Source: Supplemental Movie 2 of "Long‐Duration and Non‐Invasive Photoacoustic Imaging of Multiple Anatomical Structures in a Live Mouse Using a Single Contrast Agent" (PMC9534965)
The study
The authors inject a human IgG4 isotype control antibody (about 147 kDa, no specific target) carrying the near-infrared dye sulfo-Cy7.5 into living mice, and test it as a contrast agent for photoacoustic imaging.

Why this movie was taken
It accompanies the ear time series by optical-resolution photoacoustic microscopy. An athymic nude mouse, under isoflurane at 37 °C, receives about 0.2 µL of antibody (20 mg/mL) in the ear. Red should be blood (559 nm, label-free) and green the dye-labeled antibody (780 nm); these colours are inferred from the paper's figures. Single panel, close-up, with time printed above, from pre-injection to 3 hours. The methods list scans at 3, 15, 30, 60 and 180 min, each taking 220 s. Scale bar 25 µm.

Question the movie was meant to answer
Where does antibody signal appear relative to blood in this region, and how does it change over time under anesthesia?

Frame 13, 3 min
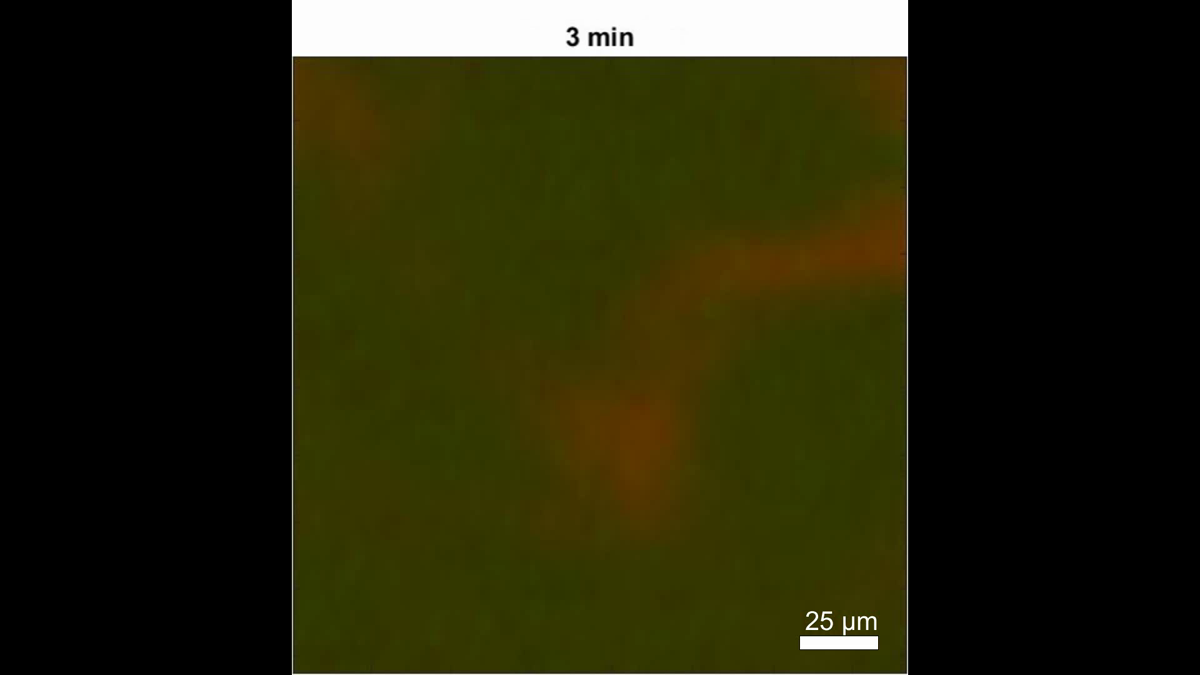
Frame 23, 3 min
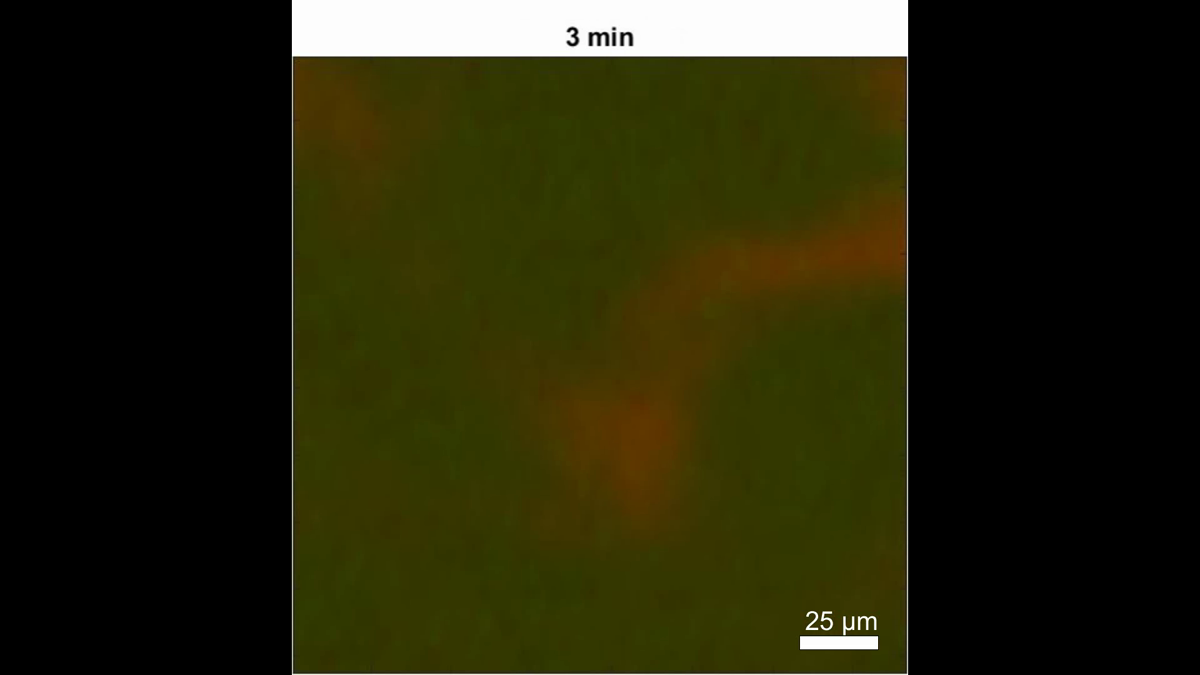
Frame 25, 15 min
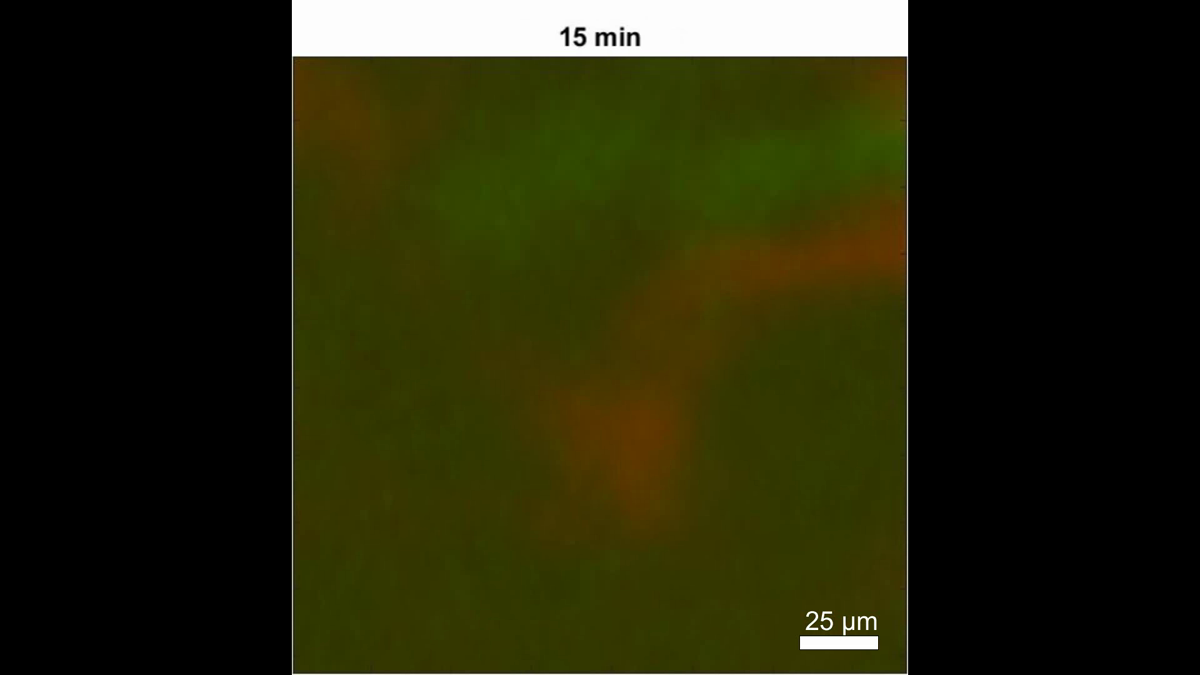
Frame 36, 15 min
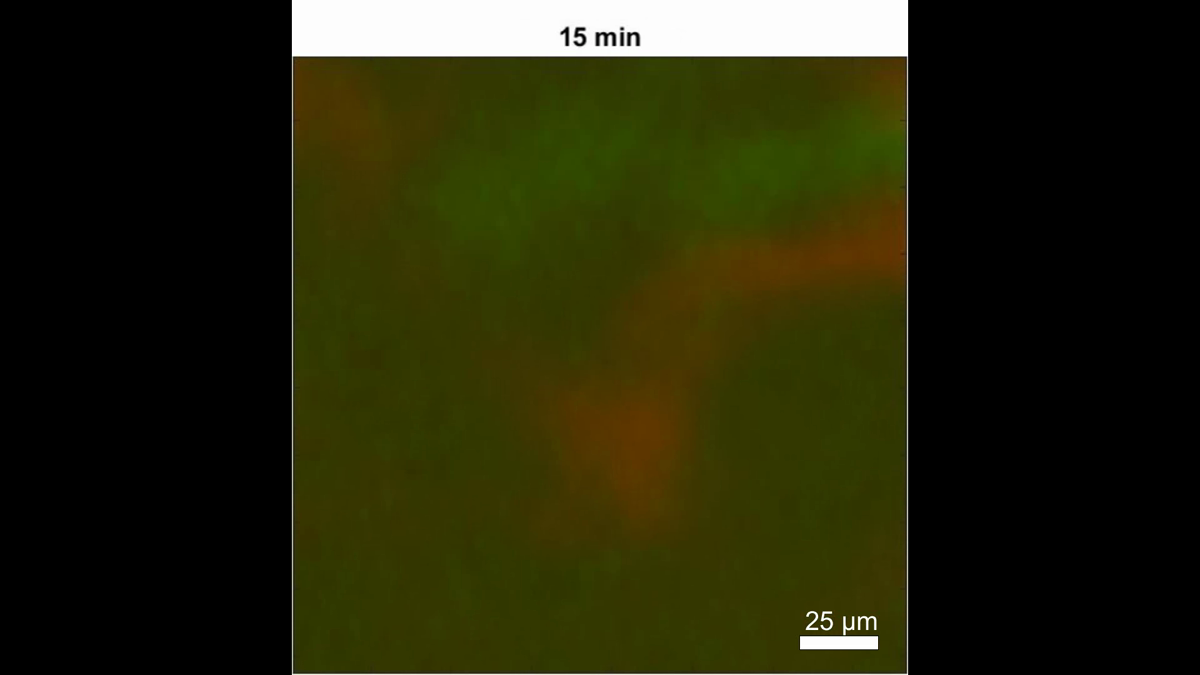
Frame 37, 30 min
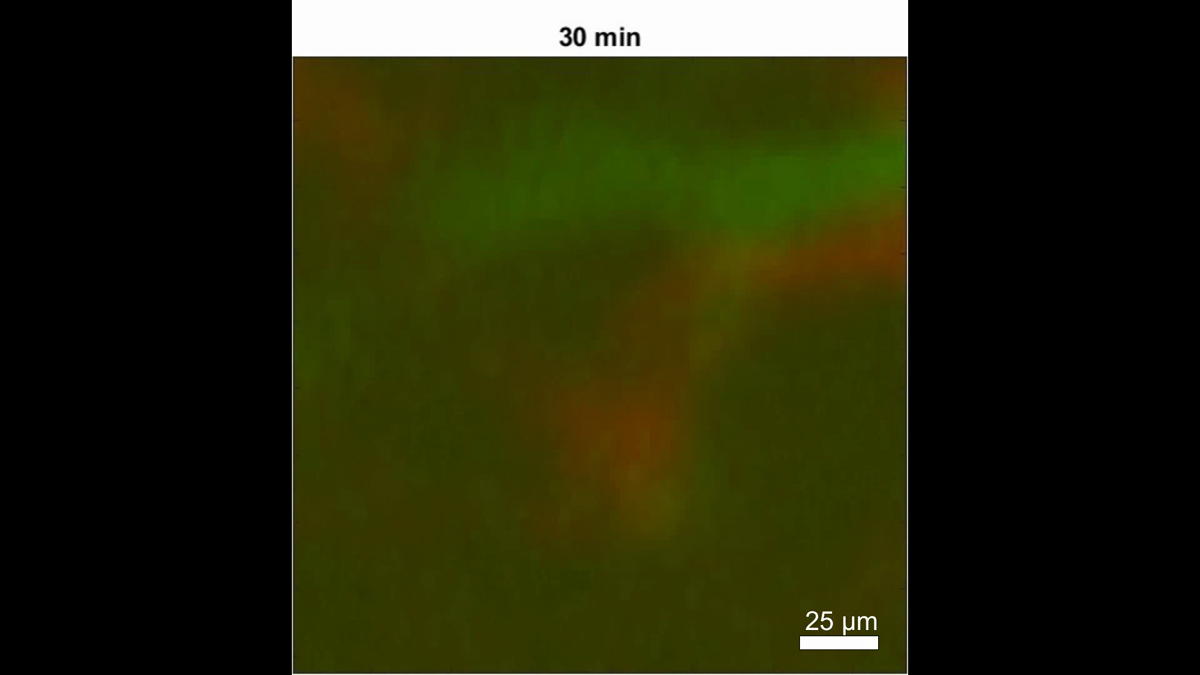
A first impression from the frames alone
Side branches of an already loaded channel fill over 1-2 hours, with the ends filling last. Seen: no structured 780 nm signal at 3 min, a patchy main arm at 15 min, a second arm in pieces at 30 min, both arms continuous at 1 h and stronger at 2 h, while tissue in the fork stays near background. The earlier notes, using the wide-field movie, place a full trunk nearby at 3 min. Known: lymph normally moves from blind ends toward collectors, and matrix antibody enters along the way. Inference: filling that starts near the trunk and ends at the tips suggests retrograde loading, by injection pressure or by diffusion in nearly still lymph. This matters for any tracer study that reads filling direction as drainage direction. Slow local uptake below the detection limit remains possible.

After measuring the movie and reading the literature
Lymph side branches slowly fill outward from trunk
In one anesthetized mouse ear, side branches of a lymph channel that was already full of injected antibody lit up over the next one to three hours, in most branches from the channel outward but with gaps, so filling order alone should not be read as drainage direction.

The untested part comes first. No measurement here shows which way lymph flowed, and all counts come from one mouse sampled at six times after injection. What can be shown is when each part of each branch became bright.

A lymph channel leaving the injected antibody is full at 3 min, while the left side arm, seen close up, shows nothing above tissue. The arm then brightens, more near the trunk than at its tip at 15 and 30 min, and both of its parts are continuous at 1 h and stronger at 2 h. The trunk stays nearly constant and the tissue beside the arm does not light up first, so scaling or antibody seeping in from visible tissue signal is unlikely to be the main cause.

The wide-field movie shows the same arm and its neighbors. I traced seven segments and asked when each point reached half of its own maximum, so that thick parts do not look early merely by being bright. Half-time rises clearly with distance from the trunk in four of seven; it rises only weakly in the other three. Time to 20% of maximum rises in all seven.

The claim that ends fill last must be narrowed. The outermost part is latest in five of seven. In five of seven, at some time, signal also lies beyond a dim gap, and the bulb of the second arm is slightly earlier than the stretch leading to it even after normalisation. Local uptake or another feeding vessel may contribute there.

Two display faults matter. Each time is one image held for many frames. The blood image in the wide-field movie is one scan reused, and in the close-up it stays still while the antibody image moves. Changes in position relative to blood should not be interpreted.

The best reading is antibody entering side branches through their lumens from the trunk, at about 65%. Retrograde loading is a further step, about 40%, since these branches may be ordinary outlets. Three branches fill far more slowly than free diffusion in an open, still tube would allow; narrow links, slow inflow or weak opposing drainage are possible and untested.

The source paper says new vessels appear under anesthesia and arrows this arm in Fig. 2a; it gives no order or rate. Large tracers spreading through skin lymphatics, and backflow in lymphedema, are known. What remains is a modest timing result in one ear. Bleaching a short branch segment, with faster scans and a lymphatic marker, would decide direction.

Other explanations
1. Forward flow: branches are ordinary outlets or collaterals draining away from the depot. For: the trunk arises at the depot and fronts move away from it. Against: bulb-like ends, slow stalled filling. About 25%; not excluded.
2. Local uptake from tissue below detection. For: distal pockets in 5 of 7 segments, the early A2 bulb, and rising background by 2 h (flank B 66 against 61). Against: graded order in 4 of 7 and no early flank signal at A. About 20% as main cause; may contribute.
3. Another vessel, out of focus or crossing, feeding the pockets (A3, E). For: these have the weakest order and long gaps. Untested. About 15% for those segments.
4. Display scaling, bleaching or saturation. Against: trunk steady from 215 to 199 over 2 h while arms rise several-fold. About 3%.
5. Drift or focus. Shifts are real and affect tips; ridge tracking and trunk registration keep the result. About 5%.
6. Blood signal. About 3%.
These overlap and are not meant to sum to one.

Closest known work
Nearest: PMC9355481 (review, opened). Fluorescence microlymphography with 150-2,000 kDa dextran spreads from a depot through superficial lymphatics; Leu et al. measured the advancing front in nude mouse tail; dye spread and dermal backflow mark poor clearance. Same: large tracer spreading outward in skin lymphatics. Differs: human skin or mouse tail; not side branches filling from a loaded trunk over hours in ear. Originals not opened.
PMC9534965 (source, opened): the same branches reported as newly visible; no order or direction.
PMC13014830 (opened): dermal backflow, retrograde flow into initial lymphatics, in patients with pump failure; disease and larger scale.
PMC9039365 (passages): modeled dermal lymphatic junctions show no backflow; cites varying flow and backflow in rat dermal lymphatics.
PMC3581585 (passages): 125 kDa dextran drained by mouse ear lymphatics; no outward branch filling in passages read.
PMC3744037 (passages): transport raised for 2-5 min after a 10 uL injection in rat tail.
PMC3978193, PMC6440485 (opened): no passage on retrograde filling found.
Left as new: per-branch timing and slow rate in one anesthetized ear.

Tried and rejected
Fixed boxes were dropped for ridge tracking because green drifts and red does not. Registering to blood was rejected because Movie 1's red is reused. Raw contiguous fronts alone were not enough, since thickness alters visibility; half-time on each point's own maximum was added, which weakened A2, A3 and E and showed that thickness does not fully explain the A2 bulb. My earlier statement that fronts advanced in four branches omitted that two of them (B, D) also show a gap at one time. Free diffusion predicts filling too fast for A, B and D. Movie 3 gives no time course. Ten searches found no report of this in ear; they cover titles and abstracts only.

